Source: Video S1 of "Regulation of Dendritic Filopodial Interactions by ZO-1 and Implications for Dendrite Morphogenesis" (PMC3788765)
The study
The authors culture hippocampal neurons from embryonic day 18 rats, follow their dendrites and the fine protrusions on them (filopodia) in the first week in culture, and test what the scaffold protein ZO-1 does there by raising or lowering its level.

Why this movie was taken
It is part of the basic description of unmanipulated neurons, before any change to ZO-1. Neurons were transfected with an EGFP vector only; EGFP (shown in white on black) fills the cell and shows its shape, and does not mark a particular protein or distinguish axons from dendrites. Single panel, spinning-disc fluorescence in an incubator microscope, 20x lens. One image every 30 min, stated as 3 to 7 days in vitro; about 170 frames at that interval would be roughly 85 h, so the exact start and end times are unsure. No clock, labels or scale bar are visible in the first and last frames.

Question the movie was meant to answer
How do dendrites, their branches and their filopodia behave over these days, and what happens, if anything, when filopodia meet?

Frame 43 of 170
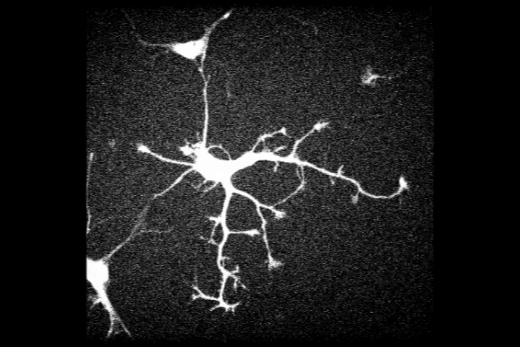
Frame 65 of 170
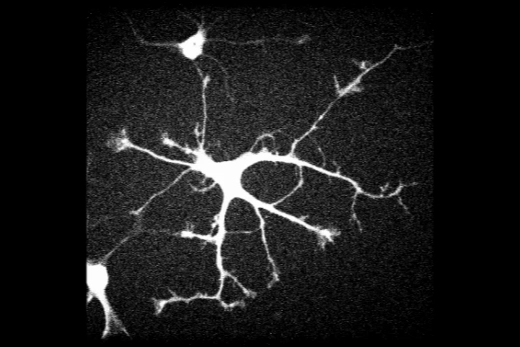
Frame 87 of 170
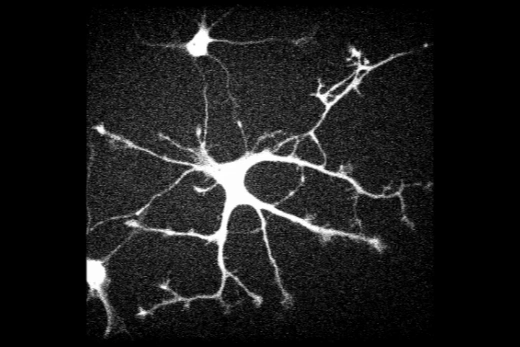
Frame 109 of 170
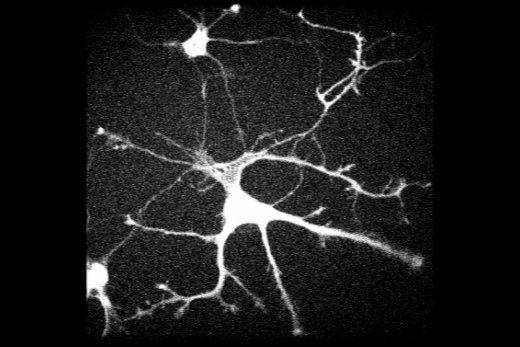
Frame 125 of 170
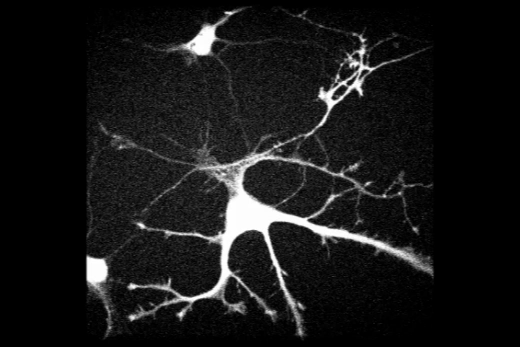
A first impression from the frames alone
Slow creep, then a rapid step of the cell body through an arbor outline that stays largely in place. Seen: the bright body creeps, then shifts fast at about frames 92-98 and slows. The inner curve of the main dendrite, the oval gap and the loop's anchor on the sister branch change little. Inference: the bulk moves inside an anchored outline, like nuclear translocation into a leading process, rather than the whole cell sliding. This would be unusual in a neuron already bearing several dendrites. EGFP does not mark the nucleus.

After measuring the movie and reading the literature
Nerve cell body relocates within its standing branches
In one untreated cultured rat neuron that already had several branches, the thick cell body crept and then shifted within a few hours into the fork of two growing branches, while the older branches stayed nearly in place and a thin, spotted sheet of cell remained behind.

This is one event in one neuron, 1 of 7 arbor-bearing neurons counted and 0 of 4 other movies, and the test that would settle it, a nuclear label, is not in the movie.

The first reader was right about what moves. The thick bright cell body creeps down and to the right from about frame 45, shifts quickly at frames 93-98, then settles. With drift removed it covers about 12 px in frames 65-84, 23.5 px in frames 90-99, and almost nothing after 109; about 56 px in all, two soma diameters. Meanwhile the upper arbor does not travel: the loop anchor, the upper branch point, the root of the old left-hand processes and a hook on the old soma stay within 3 px. The lower branch points shift by 2-3 px.

The word "step" needs care. The centroid exaggerates it, because the thinning old soma drops out of the mask. Without a mask the fork fills at about 1.6 px per frame in frames 88-98, against 0.4 before, and the new site goes from mostly dark to saturated in ten frames. But the fork edge had made one earlier quick advance, at frames 74-78, which partly reversed. The old soma thins over about 20 h and stays as a dark-spotted sheet from which older processes still emerge. No lost frames or stage jump fall at the step; the display rescale is later.

The best reading is somal translocation in a neuron that already has several branches. After frame 98 the only body thick enough to hold a nucleus is in the new place. Against it, the thickest point jumps 20 px in one frame between two similarly thick regions, which also fits a fork that thickens while the old soma spreads with its nucleus. I give that a quarter. The cause is untested: the lower-right branch had been growing, which would fit a pull, but its tip slowed during the step.

Four other movies, each about 30 h or less, show nothing of this size in their main neurons; one control shows mild filling of a fork.

The passages read in the paper do not mention the movement, and Fig 1B is a short crop of filopodial contacts. Somata of cultured neurons are known to go on moving after neurites form (nearest PMC3222678), and extension followed by somal translocation is standard in migrating neurons. What remains is a single example of this inside a nearly fixed multi-branch arbor: a new case of a known kind, worth a nuclear and axon marker.

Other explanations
(1) Thickening or webbing of the fork plus spreading of the old soma, nucleus staying behind: about 25%. For: saturation; the thickest point jumps 20 px between two similarly thick regions in one frame; the old site thins over about 20 h while the front steps; S2 shows mild fork filling. Against: after frame 98 the old site is a thin spotted sheet and the only nucleus-sized thick body seen is at the new site.
(2) Whole-cell sliding or stage drift: <2%. Landmarks on the same cell move at most 3 px in frames 92-109.
(3) Lost frames or display change: <2%; the rescale is at 117->118.
(4) Injury or degeneration: about 2%. Branches keep growing afterwards and no blebbing was seen.
(5) Ordinary migration of a still-immature neuron is not separable from the best explanation without MAP2, axon or migration markers; it is the same motion under another name and shares its probability.

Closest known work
Nearest: PMC3222678 (passages opened): rat hippocampal neurons in culture migrate, slowing with age; somata cluster over days as neurites fasciculate. Same: somata relocate after neurites form, possibly by mechanical coupling. Differs: population tracks and clusters, no soma passing through a fixed arbor; it reports zero long-term displacement on coatings other than Matrigel or laminin in its 0 DIV assay, whereas this dish was poly-L-lysine.
PMC6783273 (passages opened): cortical somata cluster until about 15 DIV; no single-cell step.
PMC11790904 (passages opened): leading-process extension raises membrane tension and triggers somal translocation; olfactory interneurons.
PMC7642122 (passages opened): branched migrating MGE interneurons move the soma by nucleokinesis in a selected direction; not multi-dendrite hippocampal cells.
PMC4338060 (passages opened): similar imaging; principal dendrite is replaced and the Golgi repositions inside the soma; no soma relocation in the passages.
PMC11536041 (passages opened): axon-carrying dendrites form by collateral or bifurcation; no soma-displacement route in the passages.
Left as new: one example of a soma changing place within a nearly fixed, multi-branch arbor and leaving its old site as a shared base for older processes.

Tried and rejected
Drift, frame loss and display jump as causes of the step. A burst of lower-right branch growth as trigger: not seen, the tip slowed. A second example in S2-S5: none; a 16 px centroid jump in S2 near frame 37 has no visible body jump and is read as mask switching. Oval-gap segmentation leaked in many frames, so landmarks were used. One of four drift landmarks (loop corner) mis-tracked by up to 11 px, so medians were used. Nine literature searches gave no title or abstract of a soma stepping through its own fixed dendritic arbor; they reach only open-access titles and abstracts.

